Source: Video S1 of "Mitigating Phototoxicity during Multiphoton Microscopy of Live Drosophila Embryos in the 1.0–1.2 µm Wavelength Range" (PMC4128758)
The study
The authors image live Drosophila embryos with pulsed near-infrared light and test how imaging rate, wavelength and pulse duration affect development. One readout is the speed of the cellularization front, the inward-moving edge of the membranes that separate the nuclei of the early embryo (stage 5).

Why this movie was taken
It illustrates how that speed is measured. The embryo is unlabelled (wild type in the matching figure) and imaged by third-harmonic generation (THG, greyscale), whose contrast here depends on local lipid droplet concentration. Top panel: time-lapse of a small region, apparently the dorsal equatorial region as in the matching figure. Bottom panel: the kymograph built from it, initially black; the images are projected along X, with Y in the direction of front progression and time on the other axis, apparently horizontal. Manually adjusted segments mark phase 3 (red) and phase 4 (green) of cellularization. The matching figure gives 3 images/min; it is not certain this applies to every movie frame. No clock or scale bar is visible in the frames supplied.

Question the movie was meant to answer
How does the front's position change over time, and how can its speed be read from unlabelled THG images?

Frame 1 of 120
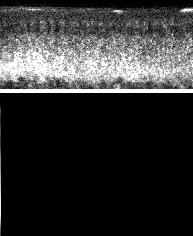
The Drosophila embryo here is still essentially one large cell, whose nuclei share a peripheral cytoplasm around central yolk. From other work, cellularization in cycle 14 encloses about 6,000 nuclei. Plasma membrane folds inward between neighbours, fed by membrane traffic that depends on microtubules and carrying actomyosin at its leading edge, the furrow canals. Ingression is slow at first, then accelerates in the last phase, so the front's position over time reports developmental health and could reveal photodamage.

THG does not tag that membrane; it mainly reports lipid droplets, which kinesin and dynein carry along microtubules whose minus ends lie apically. The front must therefore be read from droplet distribution.

At this moment the droplets are strongly stratified. A droplet-poor layer lies beneath the embryo surface and contains a row of faintly alternating dark and brighter spots, probably nuclei separated by cytoplasm. Deeper, signal rises to an intense band, the droplet-rich basal cytoplasm, which ends unevenly against darker material, probably the yolk border. No continuous ingressing front is distinguishable, which fits early cellularization but does not establish its exact phase. The kymograph holds only its first time column, repeating this dim-to-bright profile, so no speed can yet be read.

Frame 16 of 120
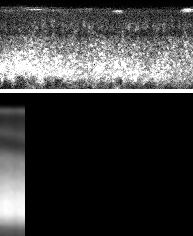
The peripheral cytoplasm is reorganizing slowly inward. In the kymograph, the faint brighter band within the droplet-poor layer drifts away from the embryo surface, and the dark band beneath it and the upper edge of the droplet-rich cytoplasm descend too. The surface and the yolk border stay almost level, so this is movement within the cortex rather than drift of the whole embryo.

The slow, shallow slope fits early membrane ingression, but two coupled processes could produce it. From other work, nuclei elongate basally as furrows lengthen, and kinesin-biased transport carries droplets basally early in cycle 14, clearing the periphery (PMC2582182). The descending faint band may be droplets near the furrow canals, while the dark zone beneath may be cytoplasm that droplets have left; neither is proven without a membrane or nuclear label. The spots in the faint band are less crisp but keep their spacing and most of their positions along the embryo, as a stable array of nuclei with cytoplasm between them would. No acceleration is visible yet.

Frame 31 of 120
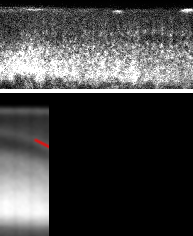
The front is now moving inward faster, though steadily rather than in a sudden burst. In the kymograph, the faint droplet band descends roughly twice as steeply as before, while the embryo surface and yolk border stay level. The authors begin their phase 3 segment here, along that faint band. Their manual fit supports my reading that the band marks the furrow tips, and its slope gives the first usable speed in relative units, since there is no scale.

The droplet-rich cytoplasm does not retreat faster to match. Its upper edge descends at less than half the band's speed, so the droplet-poor gap ahead of the front has already shrunk by about a third. Front advance and basal droplet clearance are therefore not locked together, even if both use the same microtubule array. From other work, exocytosis and unfolding of surface microvilli supply membrane for furrow growth; a greater supply could explain the steepening, but neither is visible here.

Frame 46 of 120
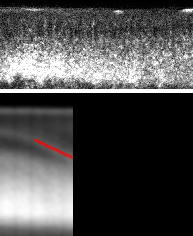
The furrow tips have probably begun to reach the basal droplet store. The gap ahead of the front keeps closing because the upper edge of the droplet-rich cytoplasm retreats more slowly than the front advances. About two thirds of the way through this interval the dark zone stops being distinguishable, and the faint band merges with the droplets below it.

The furrows meanwhile extend at a nearly constant rate along the authors' straight phase 3 segment, with no visible burst, and the forming cells deepen with them. That segment is a manual fit, so its straightness is not independent proof of constant speed.

Behind the front, the peripheral layer stays droplet-poor and darkens in its deeper part. Faint streaks running perpendicular to the surface have become clearer there, with the same spacing as the earlier spots and continuous with them in position. They are probably droplets or cytoplasm between elongating nuclei, along new lateral membranes, though THG alone cannot identify them.

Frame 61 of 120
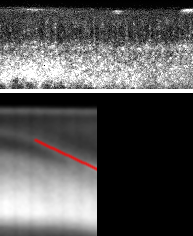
The front now runs along the top of the droplet store. The droplet-poor layer meets droplet-rich cytoplasm at a sharper, fairly level edge, and by the end of the interval a faint brighter row is emerging just beneath that edge. The front is read from this edge rather than from a separate faint band. The edge descends at about the slope of the phase 3 segment, with no phase 4 acceleration, so meeting the droplets does not visibly slow ingression.

Behind the front, the perpendicular streaks are clearer and reach close to the edge. This strengthens the reading that they follow lateral membranes between deepening cells, although they could be droplets in the narrow cytoplasm beside elongated nuclei. Streaks near both ends of the region have crept toward its middle, by now about half a streak spacing since the start, while marks on the embryo surface stayed in place. From other work, nuclei flow from both poles toward the mid-dorsal region during stage 5 (PMC1794437), which this convergence fits.

The yolk border, almost level at first, now sinks steadily throughout the interval. Droplet-rich cytoplasm is probably being displaced inward as the cell layer deepens; active basal transport could also contribute, and THG cannot separate the two.

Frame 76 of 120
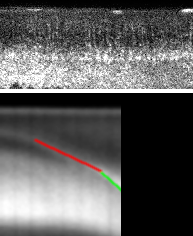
The front has entered its fast phase. Soon after the last note, its path bends inward, and the authors' phase 4 segment is nearly twice as steep as phase 3, a relative speed ratio that needs no scale. From other work, furrows in cycle 14 have a slow phase and then a fast one whose maximum rate is about 2.4 times higher (PMC5786337), but this movie cannot identify the driver.

A row of bright, roughly regular spots has sharpened at the front, with dimmer cytoplasm beneath, and the authors' fit follows its lower side. The spots repeat at about the spacing of the streaks above, as expected if droplets gather in the basal ends of the forming cells or near the furrow tips between them. Because the droplet-poor layer's edge descends more slowly than the front, the bright zone between them widens, suggesting that furrows are now enclosing droplet-rich cytoplasm, not only pushing it ahead.

The yolk border keeps sinking and is mostly leaving the field, strengthening the case for inward displacement. Streaks at both ends of the region keep converging on its middle.

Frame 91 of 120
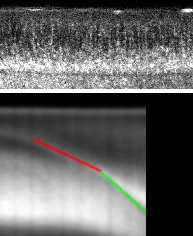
The furrows keep driving inward at the fast rate, with no slowing as the cells deepen. The front still follows the authors' straight phase 4 segment, though this is a manual fit, and the embryo surface stays level.

The forming cells now seem to be partitioning the droplet store. The row of bright spots has broadened into a nearly continuous droplet-rich band behind the front, while the deeper cytoplasm is dimmer. The upper edge of this band hardly descends, so the band thickens mainly because the front outruns it. A thin, fairly level dark line underlies the band and moves inward at nearly the front's pace. It is probably a droplet-poor zone at the cell bases, where actomyosin rings are known to narrow the cells, but ring closure cannot be seen here. In the same study's THG movie of a whole embryo (Video S2), a similar dark line divides the droplet store and descends toward the yolk. Droplets above it would go to the new cells and those below to the yolk cell.

The peripheral layer has stopped darkening and brightens slightly, although the surface line does not, so a few droplets may already be moving apically. Streaks between the cells remain clear, consistent with lengthening lateral membranes.

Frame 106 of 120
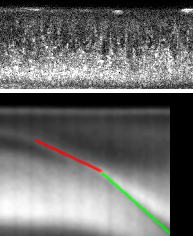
The furrows continue inward at nearly the same fast rate, and the front has almost reached the deep limit of the imaged region. The kymograph path still fits the straight phase 4 segment, with the surface level, so steady ingression remains the simplest reading and no endpoint is visible.

The droplet-rich band descends more slowly than the fitted front, and the dark zone between them has widened. This supports a droplet-poor zone at the cell bases, perhaps around the furrow canals, although cytoplasm or yolk near the field limit could contribute.

Droplets now spread more broadly through the cells' basal portions: the band is dimmer at its peak and more diffuse, its apical edge has stopped descending, and dark, elongated pockets reach into it between brighter streaks. The pockets are probably basal parts of nuclei or droplet-poor cytoplasm. The peripheral layer continues its slight, gradual brightening. From other work, net droplet transport turns apical later in cycle 14, around gastrulation, "clouding" the periphery (PMC2582182). A weakening basal bias and the first apical return fit both changes, but single droplets are not resolved. The convergence of the streaks along the embryo has meanwhile paused.

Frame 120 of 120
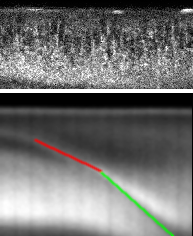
The tissue itself begins to move as cellularization nears its end. The streaks at one end of the region slide along the embryo by about half a streak spacing or more, toward the other end, where they hardly move; marks on the embryo surface stay in place. Cells are therefore being pushed together or carried along, probably by early gastrulation movements, though the driver is outside the field. At the end where the shift is largest, the droplet band's deep border stops descending and lies shallower than elsewhere, so cell depth or position now varies along the embryo and the X-projection blurs the late kymograph.

The front passes beyond the imaged depth early in this interval, so the phase 4 segment ends at the field limit and does not show when cellularization finishes. The authors' completed fits give a phase 4 speed about 1.9 times that of phase 3.

The cells' droplets become less concentrated basally. The bright band dims and broadens, its apical edge shifts slightly toward the surface, and the peripheral layer goes on brightening as it has since early in phase 4, while bright streaks between dark pockets reach closer to the surface. This favours net apical droplet return, probably early clouding as transport bias shifts, although the sliding tissue passing through the optical section could contribute.

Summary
The embryo turns its shared peripheral cytoplasm into cells by driving plasma membrane furrows inward between nuclei. THG shows this indirectly, through lipid droplets. Assuming 3 images/min, the movie spans about 40 min. At first, droplets are concentrated basally below a droplet-poor periphery, and the front, a faint droplet band, advances slowly. From about frame 22 (7 min) it follows the steady phase 3 fit. The dark zone ahead shrinks and is gone by about frame 41 (14 min), when the front meets the basal droplet store. Around frame 63 (21 min) it switches to phase 4, nearly twice as fast, and leaves the imaged depth near frame 108 (36 min). Droplets accumulate in a band behind the front, probably in the forming cells' basal ends, above a dark line that descends with it. Streaks, probably along lateral membranes, lengthen and converge toward the middle of the region. The band then dims and spreads apically, and the tissue starts to slide. From other work, membrane traffic and microtubule-based droplet transport underlie these changes; neither is seen directly.

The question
The movie answers this clearly for relative speed, but only partly for absolute speed. The front's position descends slowly at first, then follows two nearly straight paths. Frames 31 and 61 show phase 3, frame 91 shows the bend into phase 4, and frame 120 shows both completed fits. Speed is the slope of each segment, depth divided by time; phase 4 is about 1.9 times phase 3. Micrometres per minute require a scale and confirmed interval. As a rough guess, if the streaks are spaced about 6 µm, as in the same study's scaled THG movie (Video S2), and the interval is 20 s, phase 3 is near 1 and phase 4 near 1.7 µm/min. The front is inferred from changing droplet landmarks, the fits are manual, and its exit from view hides the end of cellularization. One embryo cannot test phototoxicity.

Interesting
First, the front outruns the droplet-poor layer's edge, and a concentrated droplet band forms behind it as the deeper store dims (frames 61–91). A dark line below the band seems to divide the store between the new cells and the yolk cell. From other work, wild-type droplets are allocated mostly to the cells (PMC10449164). I am moderately confident. Imaging labelled membranes and droplets together, then slowing ingression or disrupting droplet transport, would test this.

Second, streaks at both ends of the region converge by well over half a streak spacing each by frame 76, while surface marks stay put. This fits the known flow of nuclei toward the mid-dorsal region (PMC1794437), so cells crowd together as they deepen. The yolk border also starts sinking by about frame 45, before the bend into phase 4. Both movements are clear, but whether either affects front speed is unknown. Tracking labelled nuclei and yolk together when furrows are slowed would help.

Third, the peripheral layer darkens until about frame 70, then brightens slowly to the end, although the surface line does not. Net droplet transport may be turning apical during phase 4, before the tissue starts to slide after frame 106. My confidence is low to moderate. Volumetric tracking of labelled droplets, including in *halo* mutants with altered transport, could separate transport from tissue movement.

